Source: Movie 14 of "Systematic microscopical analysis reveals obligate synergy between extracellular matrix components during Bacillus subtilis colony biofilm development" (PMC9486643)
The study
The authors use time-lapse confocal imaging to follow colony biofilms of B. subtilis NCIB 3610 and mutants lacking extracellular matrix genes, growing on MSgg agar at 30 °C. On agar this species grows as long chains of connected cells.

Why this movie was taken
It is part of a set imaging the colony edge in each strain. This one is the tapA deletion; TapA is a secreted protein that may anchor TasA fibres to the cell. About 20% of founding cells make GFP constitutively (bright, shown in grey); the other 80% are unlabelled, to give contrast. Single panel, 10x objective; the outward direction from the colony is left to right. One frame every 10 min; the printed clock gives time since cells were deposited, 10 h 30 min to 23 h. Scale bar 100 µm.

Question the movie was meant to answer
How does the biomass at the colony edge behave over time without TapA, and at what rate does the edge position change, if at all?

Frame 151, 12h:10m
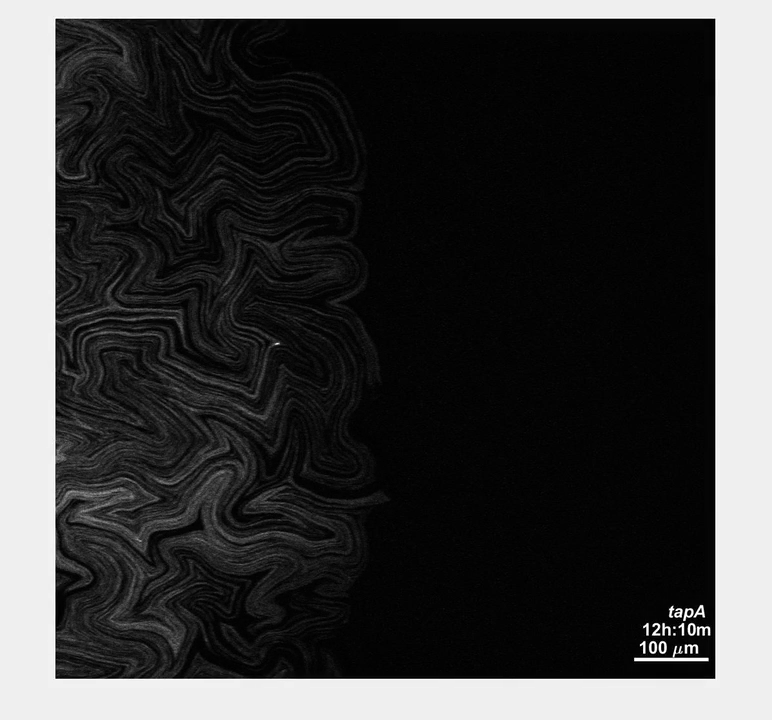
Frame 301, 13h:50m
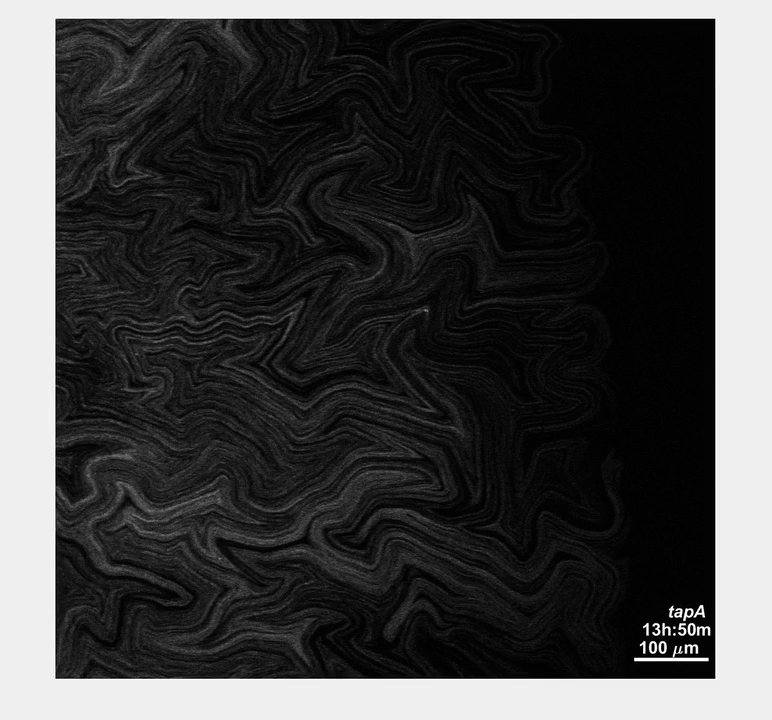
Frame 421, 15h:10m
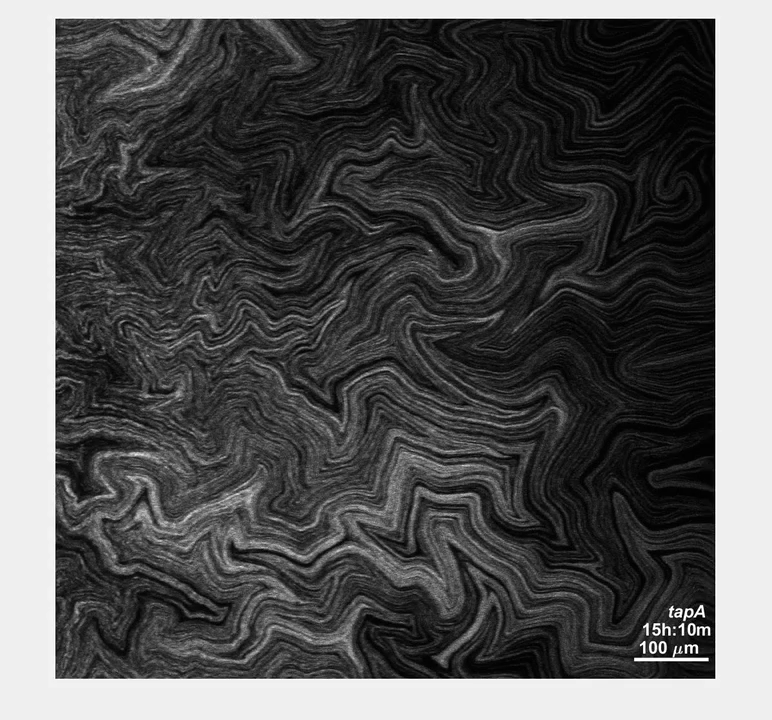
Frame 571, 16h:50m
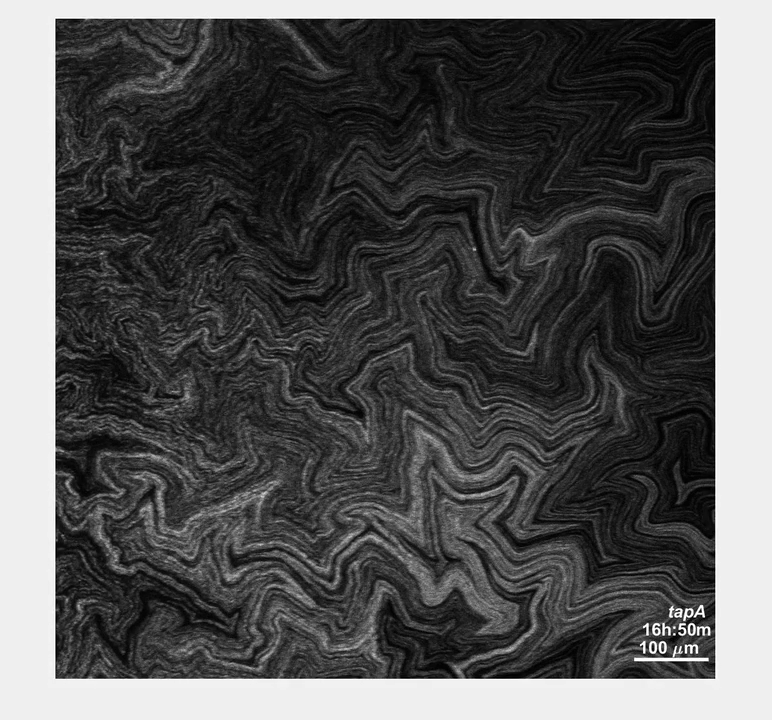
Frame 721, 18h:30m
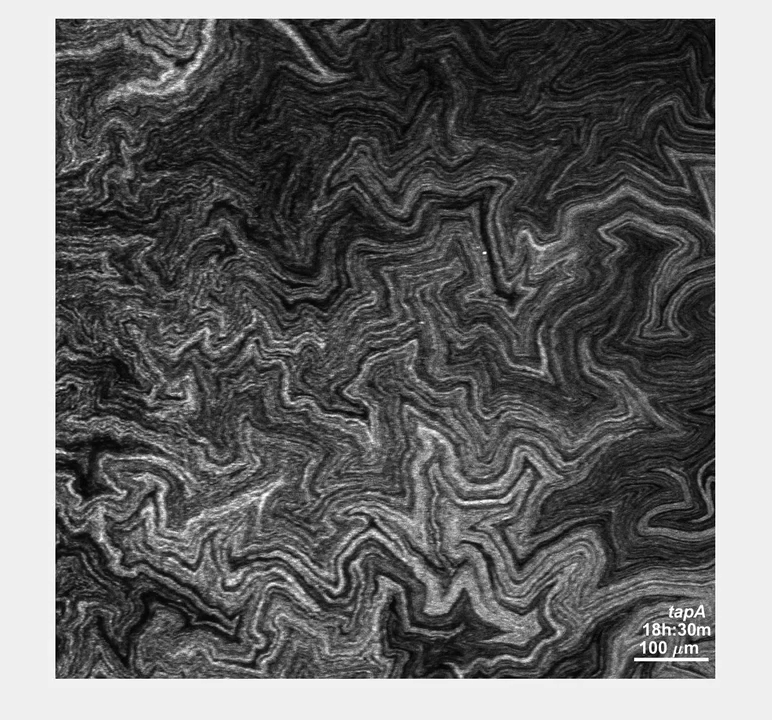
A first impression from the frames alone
A straight bundle aligned with expansion develops short, regular waves after the front has moved on, then sharpens into zigzags. Seen: around 12h:30m-13h:00m this bundle is a set of nearly straight parallel strands. By about 13h:20m-14h:00m it carries several small, fairly evenly spaced waves, much shorter than the large lobes and chevrons nearby. Later the same zone holds sharp zigzags. Inference: while local outward stretching keeps pace with chain elongation, a chain aligned with it can stay straight. Once stretching falls below elongation, the chain is compressed along its length and buckles at a preferred wavelength. If so, the start of waviness marks where growth can no longer be exported to the front, and the notes' slowing is not simply growth arrest. The notes treat all folds as one process and do not separate this second, finer generation.

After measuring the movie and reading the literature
Straight bacterial chains turn wavy as stretching fades
In both of the two chain bundles traced (one in each of two Bacillus subtilis mutants, both picked because they become wavy), a straight bundle turned wavy while the local outward stretch measured along it was falling; what causes the waves was not tested.

What was not tested comes first. No stress was measured, no bundle that kept stretching was followed as a control, agar stiffness was not varied and wild type was not opened. The cause of the waves is therefore inferred.

B. subtilis spreads on agar as long, folded chains. The first reader chose an outward-running bundle in the tapA mutant that seemed straight, then wavy. That is confirmed. The contour of one strand exceeded its end-to-end distance by 1.0% at 12.5-12.8 h, 2.8% at 13.5 h and 10.6% at 14.5 h; a neighbouring strand agrees. Final crest gaps were 59-69 µm, but newer crests began 42-47 µm apart, and faint pixel-sized crests were present at 12.5 h, so the waves are only roughly regular and the onset is gradual. Zigzags were judged by eye.

The proposed reason is that stretch keeps a growing chain straight until it falls behind elongation. In 2 of 2 bundles traced, one in tapA and one in sipW, both chosen because they wave, flow-measured stretch fell as waviness rose: 0.47 to 0.13/h in tapA and 0.57 to 0.17/h in sipW. The tapA front kept a steady 188 µm/h, so the loss of stretch is not front slowing.

Several measurements weaken the reading. Excess contour and waviness are largely one fact. Elongation fell too: contour rates dropped from 0.38 to 0.33/h in tapA and 0.50 to 0.37/h in sipW, and the flow-based estimate for tapA drops from about 0.44 to 0.25/h. All are under the 0.77/h implied by a 54-min division time. So slower growth is a large part of it, even if not outright arrest. The bundle still lengthened from 211 to 272 µm after onset. The field-wide test of four movies fell with distance in only two, and these rose again deeper. In-phase strands and kinks beside a fold junction would also fit squeezing by neighbours.

In the source paper I read keyword passages, Figs 3 and 6 and supplement legends: edge and landmark positions are plotted, but I saw no measurement of secondary waves. Fig. 5, which shows landmark tracks from this experiment, was not opened because the call budget was spent. The closest opened paper already shows growth buckling of chains, repeating on straight parts about 69 µm apart. What is left is a time-resolved case in two mutants, with its mechanism open: a new case of a known kind.

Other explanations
1) Squeezing by neighbouring folds or by a slowed interior (about 25%): same kinematics; parallel strands wave in phase, and the sharpest sipW kinks lie beside a fold junction, which favours it. Not excluded. 2) Waves or their seeds made at the margin and later amplified (about 10%): against, sipW is straight until 13.8 h and tapA deviation is about a pixel before 13 h; for, faint early crests in tapA. 3) Display, focus or projection artefact (under 5%): brightness scaling jumps between time points but does not move ridges; maximum projections could hide out-of-plane cells. 4) Front slowing as the cause of falling stretch: rejected for tapA, where the front was steady.

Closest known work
Nearest: PMC6533293 (opened), chaining B. subtilis: friction-driven local buckling of single chains above 138 ± 26 µm; later buckles arise on the remaining straight parts, half that length apart (about 69 µm); films fold in sequence. Same: repeated growth buckling of straight segments, and similar spacing (perhaps coincidence: different conditions, single chain against bundle, one strand here). Left as new: only the time-resolved case of a bundle inside a spreading monolayer waving as its measured local stretch falls. PMC4403855 (opened): bundles and loops push outward, and folding affects expansion; tasA loops show more folds. PMC13506060 (opened): chains in liquid crystal grow straight then buckle at several places, with contour/end-to-end measured. PMC6180060 (abstract only): E. coli colony as an active nematic. The full texts were read in passages, not whole.

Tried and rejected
Field-wide stretch along chains against distance from the front, in 4 edge movies: tapA fell from 0.45/h (30-100 µm) to 0.12/h (400-500 µm) and tasA from 0.41 to 0.04/h, but both rose again deeper (0.22 and 0.26/h at 600-750 µm), sipW was jagged (0.33, then 0.04, then 0.35/h), and bslA was flat (0.25-0.29/h) with faulty front positions. So a general stretch zone is supported in at most 2 of 4 movies and contradicted by the deep bins; I do not claim one. Straightened strips gave no trackable texture along the strand, so material slip is unresolved. The 12.5 h crests were not counted as real waves (below one pixel), nor can they be dismissed. Between 12.5 and 14.5 h the second crest lagged the flow-tracked material near it, so the early crests were not simply carried with it. A trace script failed and a flow script printed nothing; neither is used.

